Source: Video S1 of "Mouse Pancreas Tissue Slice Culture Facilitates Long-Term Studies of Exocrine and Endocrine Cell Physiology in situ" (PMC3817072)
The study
The authors cut 150 µm slices of adult mouse pancreas, keep them in organotypic culture for up to 7 days, and assess the morphology, viability and secretory function of the exocrine acinar cells and endocrine beta cells.

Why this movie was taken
It tests acinar cell function in a slice on the day of preparation; companion movies use slices cultured for 4 and 7 days. The slice is loaded with the calcium indicator Oregon Green 488 BAPTA-1 and perfused at 37°C. Caerulein, a secretagogue that triggers amylase release, is applied at 10 pM at 60 s. It is a single-panel confocal view of acinar cells in a pancreatic lobule, with an optical section of about 16 µm. Rainbow colours show fluorescence intensity: blue is low, green medium and red high free intracellular calcium. One image every 2 s; the printed clock runs from 0 to 598 s. Scale bar 50 µm.

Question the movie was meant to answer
Does calcium in the acinar cells of a fresh slice change after caerulein is applied, and if so, when, where and in what pattern?

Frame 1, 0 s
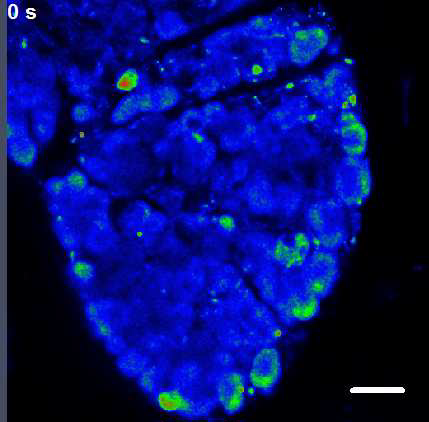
This fresh slice holds a pancreatic lobule packed with acini, clusters of pyramidal cells whose apical poles, filled with zymogen granules, surround a small lumen. Dark clefts, probably connective tissue septa, divide the lobule. In acinar cells generally, caerulein mimics cholecystokinin: it activates Gq-coupled CCK1 receptors, phospholipase C makes IP3, and the endoplasmic reticulum releases calcium. That release typically starts apically, where it triggers exocytosis of amylase-containing granules, and may spread basally before SERCA and plasma-membrane pumps restore resting levels. Picomolar doses usually evoke repeated spikes rather than one sustained rise, so the 10 pM pulse at 60 s tests whether receptors, stores and pumps survived slicing.

Now, a minute before the stimulus, the tissue is mostly at rest: the indicator is uniformly dim across most acini, as expected for low cytosolic calcium. A minority of cells, many along the lobule's margin, are brighter, and a few are very bright. These may be injured cells with raised calcium, but the indicator is single-wavelength, so heavier dye loading at the exposed edge could look the same. Some bright cells have a dimmer interior, possibly the nucleus or granule region. One frame cannot reveal spontaneous spiking; changes from each cell's own baseline will matter.

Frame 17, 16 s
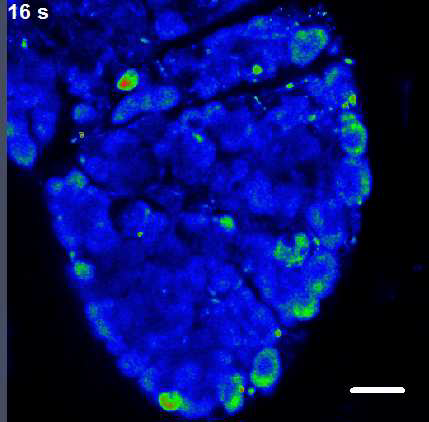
Almost all acinar cells stay at rest through these first 16 s, and no wave crosses an acinus. In the dim majority, calcium leak from the endoplasmic reticulum is probably balanced by SERCA and plasma-membrane pumps, with too little IP3 to open the release channels. One exception is very small: a spot a few micrometres wide, at one tip of an interior cell, brightens from about 7 s, peaks near 10 s and is fading by 16 s. It is probably a brief spontaneous release that stays local and recruits no neighbour. Such activity is not surprising, since in another slice study about half of the acinar cells oscillated before any agonist was given (PMC9165796).

The bright cells at the margin and the few inside the lobule hold their level and their internal pattern. That steadiness argues against their being caught in mid-spike, since acinar spikes usually decay within seconds to tens of seconds. It fits either a lasting calcium elevation from cutting damage or heavy dye loading, and does not separate the two. This gives a nearly quiet baseline ahead of caerulein.

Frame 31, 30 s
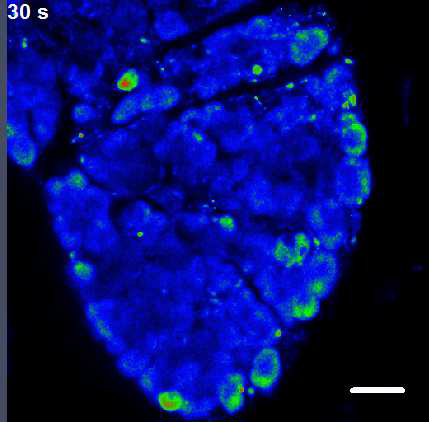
The acinar cells are still at rest halfway to the stimulus: from 16 to 30 s the small spot in the interior cell finishes fading by about 20 s, no other cell clearly leaves its own baseline and no calcium rise passes between neighbours. One local event in half a minute means that frequent spontaneous spiking is unlikely in this section, although slow spiking with intervals of a minute or more could still be missed.

The bright cells, both at the lobule's edge and inside it, keep their level and internal pattern too. A half-minute plateau makes a passing spike still less likely, but leaves damage and heavy dye loading unresolved. Caerulein may help: a cell that is merely dye-rich should still be able to respond, whereas one with failed calcium control probably would not, though a healthy cell may also ignore so low a dose.

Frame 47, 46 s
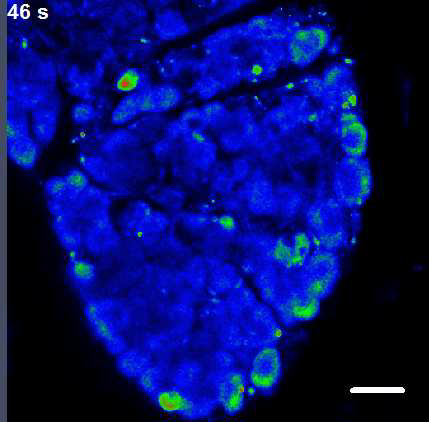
The acinar cells remain almost entirely at rest from 30 to 46 s, and no calcium rise travels between neighbouring cells. The isolated oval acinus on the margin is the one likely exception: its dim centre and one end strengthen faintly from about 31 s and settle by about 45 s. This is probably a small release that fails to grow into a full spike. The other bright cells at the margin and inside the lobule keep their level and internal pattern, so nothing new separates injury from heavy dye loading.

The record now spans 46 s, with 14 s to go before caerulein. Perfusion at 37°C and repeated laser scanning have not set off any widespread calcium release, but small local rises do occur without the drug. A single cell firing near 60 s would therefore mean little, and a coordinated onset in many cells after the drug arrives would be the stronger evidence.

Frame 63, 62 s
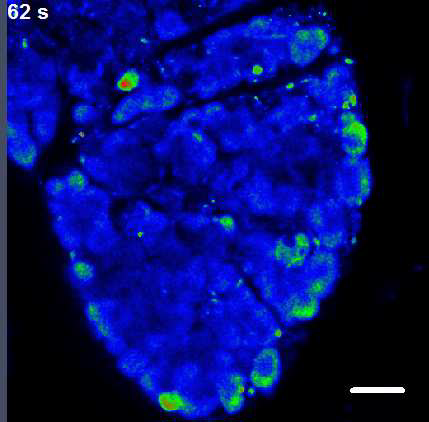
Two cells on opposite margins of the lobule have now raised their calcium, while nearly all the others stay at rest. The first, already bright, had a ring-like signal around a dim centre until about 54 s. It steps up at about 55 s and climbs steeply from 60 s, and by 62 s the signal has filled much of the centre. That is probably store release spreading through the cytosol, perhaps into the nucleus or granule region. The second, one of the elongated cells on the opposite margin, starts at about 57 s and has also reached a raised level by 62 s. No rise passes to the neighbours of either cell.

Both rises start just before caerulein's nominal 60 s, and the drug still has to reach and penetrate the tissue, so they are more likely spontaneous than a response, unless the marked time is imprecise. They also show that at least one bright marginal cell is not locked at a fixed calcium level, which weakens the injury explanation for that cell.

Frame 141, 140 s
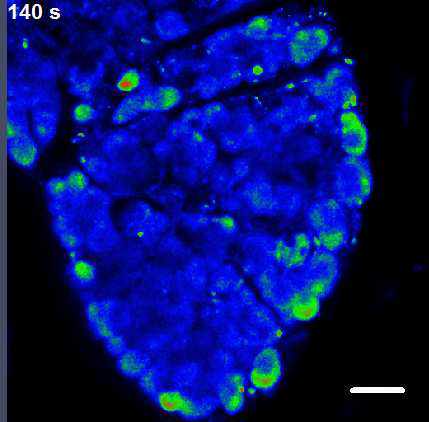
The acinar cells are now responding, probably to caerulein, with separate calcium rises rather than one tissue-wide surge. The early riser has fallen back to its ring-like pattern by 75 s, but the tissue is not silent afterwards: a few groups fire alone, including marginal cells near 75 s, one end of the oval acinus at about 80 s and one end of the elongated acinus beside the septum at 80 to 100 s. Rises become much more frequent from about 95 to 110 s and reach many acini by 140 s. This lag of roughly 35 to 50 s fits delivery and diffusion of the drug plus slow IP3 build-up; another slice study found 90 to 120 s at the same dose (PMC9165796). The sparse rises before 95 s could be spontaneous or the first responders.

Cells keep their own timing: a small isolated cell between septa is high at 101 s, low at 114 and 127 s, and high again at 140 s. Such rise and recovery implies working release and pumps, probably IP3-driven oscillation. Interior rises are fewer and weaker, perhaps from poorer drug access or dye loading. Some bright cells respond, and even the brightest cell near the septum strengthens slightly at about 113 to 124 s. The bright cell at the lobule's tip stays steady.

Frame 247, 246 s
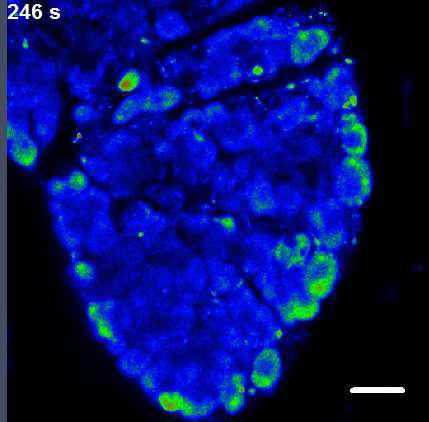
The acinar cells keep cycling calcium more than three minutes after caerulein, so the response is now a sustained but unsynchronised series of spikes. The summed signal of the lobule crests near 165 s, when several marginal groups happen to be high together, and then eases as they drift apart. In the isolated oval acinus the two ends take turns: one is high at 134 to 140 s and again near 200 s, the other at about 172 s. They probably belong to different cells. The elongated acinus beside the septum dims and then rises again between about 215 and 230 s. These returns to baseline suggest stores that refill between releases, with IP3 receptor feedback and SERCA probably setting each cell's interval of roughly a minute.

Neighbouring groups still follow separate timing: one marginal group peaks at 207 to 215 s, and the group beside it only near 250 s. That fits other slices, where cells share a rhythm within an acinus but not between acini (PMC9165796).

Interior acini join with smaller, local rises, for example near 207 and 223 s. The brightest cell near the septum also spikes, from about 154 to 180 s, and recovers. It is therefore not a cell with failed calcium control.

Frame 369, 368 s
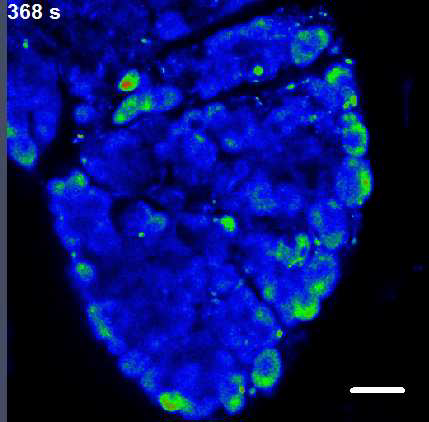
The acinar cells are still spiking about five minutes after caerulein, with no sign of fading or merging into a plateau, so stores are probably refilled between releases and the CCK1 pathway has not visibly desensitised at this low dose. In the oval marginal acinus one end fires near 268 s and the other near 280 s, but near 330 s the first end fires alone, so a spike at one end does not reliably trigger the other. In the elongated acinus beside the septum, one end is raised near 302 s and again near 370 s, keeping roughly the earlier one-minute interval, while the far end shows no full spike.

Interior acini now take a clearer part: several rise at 322 to 337 s, a central one at 345 to 352 s, and another shows a small spot at 337 s and a broader rise at 368 s. This weakens poor drug access as a full explanation for their earlier quiet, though slow diffusion could have delayed them.

In the acinus at the lobule's upper margin, one part fires at 322 to 329 s while the rest stays lower, so coupling does not force whole-acinus spikes. The brightest cell near the septum spikes again at about 261 to 285 s. Its signal lies near the top of the display range, so its rises look small.

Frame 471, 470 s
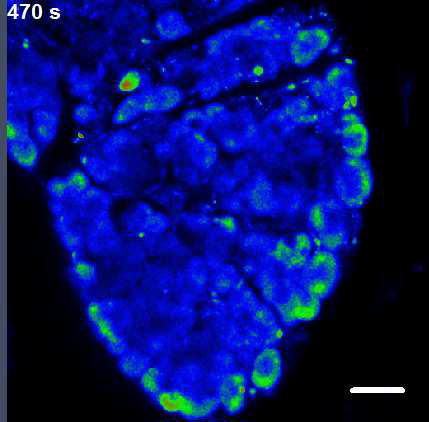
The acinar cells are still cycling calcium almost seven minutes after caerulein, with no clear run-down, which argues for continued IP3 production and effective refilling of stores by SERCA. Activity passes irregularly around the lobule. In the acinus at the upper margin, one side fires near 385 s and the other only near 408 s, and both are down by about 424 s. A marginal group beside the long cleft peaks at 416 to 424 s.

The oval acinus across that cleft fires at one end near 378 s with little change at the other, whose last full spike was near 330 s. That other end then spikes near 434 s, and the first follows near 447 s. The apparent shift from end to end over about 13 s could be release recruiting cells in turn, but one end has just fired without the other, so independent rhythms that happen to overlap are at least as likely. Each end now waits roughly 70 to 100 s between spikes.

Interior cells beside the long cleft rise strongly at 455 to 462 s and are falling by 470 s, so not every response away from the edge is weak. The brightest cell near the septum spikes once more, at about 392 to 414 s.

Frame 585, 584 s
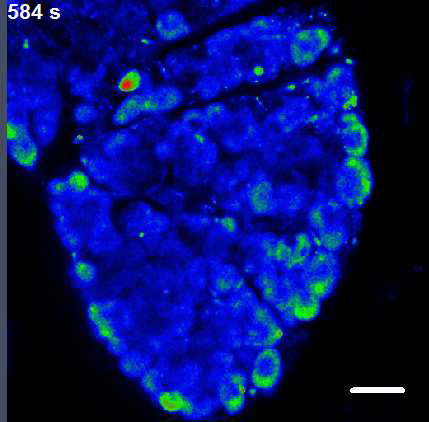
The acinar cells are still spiking nearly nine minutes after caerulein, without run-down or a sustained plateau, so IP3-driven release and store refilling probably continue. In the oval acinus across the long cleft the two ends now fire almost together, one at about 529 s and the other 2 s later. The acinus is full by 538 s and low again by about 560 s. The ends last peaked near 447 and 434 s, so their intervals are about 90 and 103 s, longer than the roughly one minute seen early.

The acinus at the upper margin rises at one side at 535 to 538 s, involves nearly all its cells by 553 s and has faded by 568 s. It did the same over about 14 s near 150 to 166 s, but at 325 s only one side fired, so recruitment varies between spikes. This slow spread suggests cells crossing threshold in turn, with or without help from gap junctions. The elongated acinus beside the septum fires along its whole length near 490 to 510 s, and then mainly at one end at 555 to 570 s.

In the interior acinus by the short cleft, a small spot appears at 545 to 553 s and a different region at 576 s, so responses there stay brief and local. The brightest cell near the septum spikes at about 478 to 500 s and is rising again from about 582 s.

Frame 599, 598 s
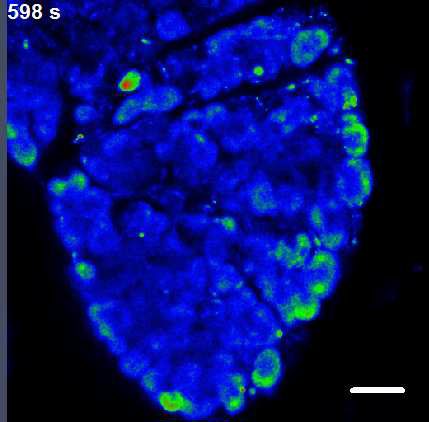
The acinar cells are still cycling out of step as the record ends, almost nine minutes after caerulein, so release and calcium clearance both remain active. More groups are falling than rising, and the lobule's summed signal drops to its lowest since about 100 s, probably because several rhythms happen to reach their troughs together. The elongated cells on the lower margin opposite the long cleft fall after 584 s, as do cells beside that cleft, probably as SERCA and plasma-membrane pumps clear calcium. Meanwhile, in a pair at the lobule's shoulder, one cell dims as its neighbour brightens, and marginal cells across the long cleft rise by 598 s. The oval acinus strengthens slightly in the last images and may be starting another rise. The brightest cell near the septum is high at about 586 s and falling by 598 s.

Overall, rises become widespread about 35 to 50 s after the nominal stimulus and recur, strongest in marginal acini and generally weaker and more local inside. That supports working caerulein signalling in a fresh slice. There is no vehicle or receptor-blocker control, though, and with two cells starting at 55 to 58 s and faint local rises earlier, some spontaneous activity may contribute. Amylase release itself is not seen.

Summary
Acinar cells release digestive enzymes when calcium rises. In acinar cells generally, caerulein acts through CCK1 receptors and IP3 to release stored calcium, and pumps then remove it. Here most cells rest for the first minute, apart from a brief local rise in one interior cell near 10 s, a faint one in the oval acinus at about 31 to 45 s, and two marginal cells that start at about 55 to 58 s. A few groups fire alone between 60 and 95 s. Widespread rises begin at roughly 95 to 110 s, 35 to 50 s after caerulein's nominal arrival.

The kymograph follows one marginal cell group that is quiet until about 90 s. It then fires eight spikes, starting near 90, 138, 205, 293, 371, 441, 500 and 557 s. Each lasts about 20 s and returns close to baseline, so release and clearance remain effective. Other acini cycle on their own timing until 598 s. Interior acini join later on average, with generally weaker, more local rises. Stores probably refill between spikes through SERCA, with IP3 receptor feedback shaping the rhythm. The brightest cell near the septum spikes too, near 163, 270, 400, 486 and 586 s, so brightness is not a sign of failure there. Only a few bright cells, such as the one at the lobule's tip, never clearly respond.

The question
Yes. Calcium changes from a nearly quiet baseline (0 and 46 s) to repeated, transient spikes, widespread from about 95 to 110 s, seen in many acini by 140 s and continuing to 598 s. The spikes are strongest at the lobule margin, generally weaker inside, and unsynchronised between acini, mostly with intervals of about 50 to 100 s and no run-down or sustained plateau. In another slice study the same dose gave oscillations of about 23 s at 0.02 Hz (PMC9165796), which is similar. The 46, 140 and 470 s frames and the kymograph show this best.

The movie answers timing, place and pattern clearly, but cause only partly. Two cells began firing before 60 s, and there is no vehicle or CCK1-blocker control. The printed clock advances 1 s per image rather than the stated 2 s, so absolute durations depend on that clock being right. Single-wavelength dye gives relative, not absolute, calcium, and secretion is not measured.

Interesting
1. The kymograph group's onset intervals run about 48, 67, 88, 78, 70, 59 and 57 s, lengthening and then shortening, while spike size changes little after a weaker first spike. IP3 production or store refilling may be adjusting. Confidence is moderate for the pattern and low for the cause. Longer recordings, dose steps and an IP3 sensor would test it.

2. An interior region on the same line brightens faintly near 153 s, then more clearly near 230, 330, 415, 493 and 578 s. Across the lobule, the first detected spike comes at a median of about 127 s in the outer 20 µm and about 155 s deeper than 40 µm from the edge. Deep cells may receive caerulein later, be less sensitive or carry less dye. The delay is moderately clear, but faint early spikes are easier to miss in dim cells. Fluorescent peptide tracing, caged agonist and a ratiometric indicator would separate these.

3. Parts of one acinus need not fire together. In the oval acinus the two ends fire alone, one after the other or, near 530 s, almost at once, and the upper-margin acinus fires partly at 322 to 329 s but almost wholly by 553 s. In another slice study cells within an acinus were usually well synchronised (PMC9165796), so coupling here may be weak or variable, or these may be adjoining acini. The pattern is clear, but confidence in the cause is low. Faster imaging with gap-junction blockers, or stimulation of a single cell, would test this.

